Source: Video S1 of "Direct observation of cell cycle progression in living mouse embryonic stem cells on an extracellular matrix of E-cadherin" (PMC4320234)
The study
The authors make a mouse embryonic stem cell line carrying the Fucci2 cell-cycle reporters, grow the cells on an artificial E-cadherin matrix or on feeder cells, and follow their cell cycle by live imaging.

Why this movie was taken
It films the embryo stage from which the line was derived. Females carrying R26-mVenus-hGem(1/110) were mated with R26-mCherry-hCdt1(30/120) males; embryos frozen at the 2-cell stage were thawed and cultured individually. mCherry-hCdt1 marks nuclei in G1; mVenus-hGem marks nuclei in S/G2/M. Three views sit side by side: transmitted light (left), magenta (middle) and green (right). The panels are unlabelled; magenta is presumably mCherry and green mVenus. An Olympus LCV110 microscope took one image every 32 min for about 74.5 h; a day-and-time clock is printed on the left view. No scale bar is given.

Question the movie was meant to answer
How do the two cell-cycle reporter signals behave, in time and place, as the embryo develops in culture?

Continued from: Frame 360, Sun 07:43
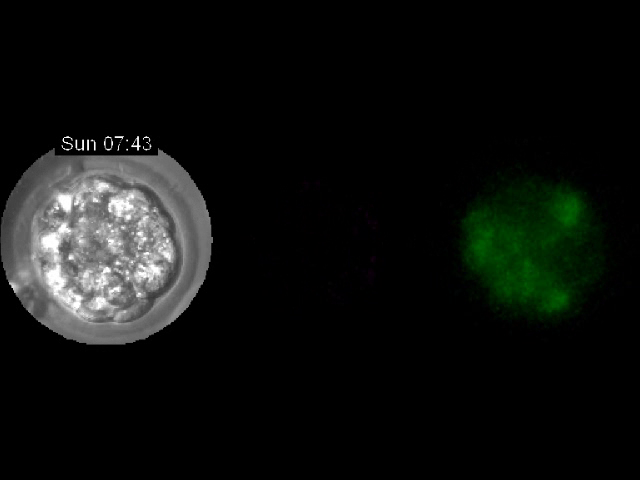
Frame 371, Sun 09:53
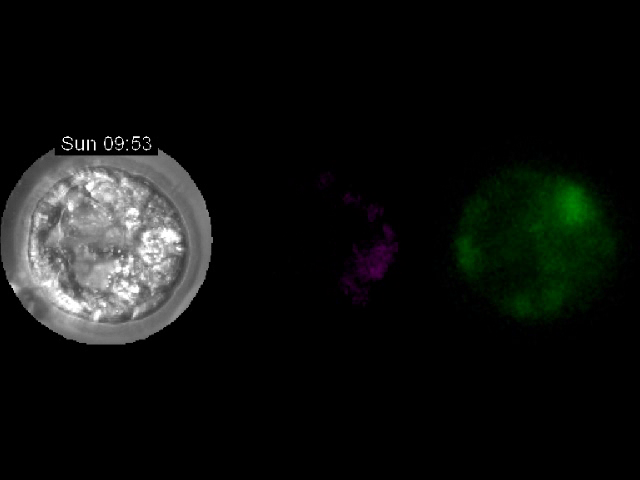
The embryo refills and stretches its wall again while a broad group of its cells probably enters or lingers in G1. It is still lobed and granular at 08:16, then clear spaces open along one side by 08:48 and enlarge through 09:53, when the embryo is about a tenth wider and its outline nearly smooth. A matching mVenus-poor interior supports a real cavity, probably from renewed pumping behind a resealed trophectoderm.

mCherry-hCdt1 rises from scattered specks at 08:16 to a sustained patch by 08:48, over the granular cell mass opposite the clear spaces, so the 07:43 specks I doubted were probably its beginning. The patch lies mostly where mVenus is weak, as expected for G1, but its ragged shape resolves no separate nuclei; cell stacking, focus or autofluorescence from stressed cells could contribute.

The upper mVenus-hGem nucleus brightens, consistent with S/G2. The lower one gives way to weaker spots by 08:48, through mitosis or displacement during refilling.

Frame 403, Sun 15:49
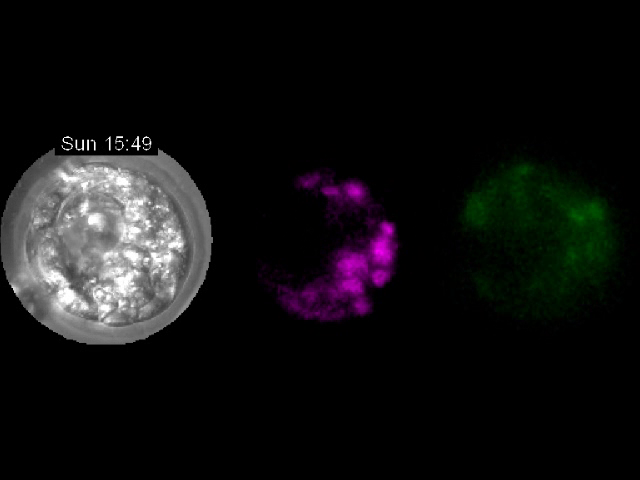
More of the embryo's cells now build up mCherry-hCdt1, probably because they stay in G1 or have paused there. The signal rises about ninefold in six hours and extends from the granular mass into arcs along the rim. By 15:49 it forms several brighter, roughly nucleus-sized lumps where mVenus-hGem is weak, which favours nuclear reporter over the autofluorescence I raised at 09:53, although cytoplasmic signal and stress-related fluorescence remain possible. Lengthening G1 is plausible in maturing blastocyst cells, but so is arrest after repeated collapse: in cultured cells this Cdt1 fragment becomes several times brighter in quiescence than in cycling G1 [PMC3774768].

The embryo first re-expands fully, with a large smooth-walled cavity from 10:25 to 12:02. The cavity then narrows at 12:35, widens by 13:39, shrinks abruptly at 14:12, is almost filled by granular cells at 15:16 and partly clears by 15:49, suggesting that pumping and leakage still compete. mCherry jumps at each contraction, so bunching of cells contributes, but it does not fall on re-expansion, so real accumulation continues. Small dark bodies inside are possibly debris.

mVenus fades overall, so fewer cells appear to be in S/G2/M. Its brightest broad patch shrinks by 13:39, splits into two spots by 14:12 and dims further; division or separating nuclei could explain this.

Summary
The embryo divides without growing, seals its surface and pumps fluid inward, while timed protein destruction drives each cell cycle. SCF-Skp2 removes mCherry-hCdt1 during S/G2/M; APC/C-Cdh1 removes mVenus-hGem from late mitosis through G1. From about four cells (Thu 13:22), the embryo reaches about eight by 19:50 and compacts into a smooth morula by about Fri 04:28. Its 8- to 16-cell divisions run from about Fri 08:14 to 18:29, marked by nuclear mVenus turning to haze and clearing. A cavity is evident by Sat 02:03. Very faint mCherry spots appear from about Fri 23:21, and a few rim cells accumulate more from about Sat 03:40. At Sat 10:08 the blastocyst collapses, probably through a trophectoderm leak, losing a fifth of its width. Cycling continues, and from Sat 22:00 the cavity reopens and is lost repeatedly, with its fullest return at about Sun 10:25–12:02. From Sun 08:48, mCherry rises about tenfold while mVenus weakens overall, suggesting that many cells enter or pause in G1. At Sun 15:49 the embryo is broad again but granular, so healthy maturation and arrest both remain possible.

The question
The movie answers partly. mVenus-hGem behaves clearly: it builds up in nuclei, disperses and disappears around division, at different times in different cells (Thu 23:04–Sat 02:03). mCherry-hCdt1 is strong in some nuclei at Thu 13:22, returns weakly in about six nuclei after the 4- to 8-cell division, and is undetected from about Fri 01:46 to 22:48. It is faint around cavitation, then clear in a few nuclei, mostly toward the rim (Sat 03:40–10:08). It comes and goes in the collapsed embryo, nearly vanishes by Sun 01:14, and becomes broad by Sun 15:49. The best handover is at the 8-cell stage (Thu 23:04–Fri 07:10). Clean alternation in individual cells is not shown, because nuclei overlap, move in depth and are sampled every 32 minutes. One embryo cannot establish what is typical.

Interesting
1. mCherry-hCdt1 is undetected for about 21 hours, from the compacting 8-cell stage until just before cavitation, through the whole 8- to 16-cell division wave. G1 may be too short for accumulation, or the reporter may be too weakly expressed to rise above the display's black level. I am confident of the pattern, not the cause. Test: pulse-label DNA synthesis with EdU, measure reporter mRNA, and track nuclei in three dimensions every few minutes.

2. The cavity is lost repeatedly, often within one interval, and regained over one to several intervals. This suggests leaks competing with pumping; I am fairly sure of the cycles, unsure of the cause. Test: follow fluorescent dextran and a tight-junction marker, and block pumping with ouabain or mitosis with nocodazole. Compare unfrozen and non-illuminated embryos to test for stress.

3. The late mCherry rise covers the granular mass and rim while mVenus fades. It steps up when the embryo contracts but does not fall when it re-expands, so bunching of cells is not the whole cause. It could mean longer G1, quiescence, arrest or stress fluorescence; I am moderately sure that some signal is nuclear reporter. Test: image reporter-free siblings, then stain the filmed embryo for CDX2, NANOG, Ki67 and cleaved caspase-3.

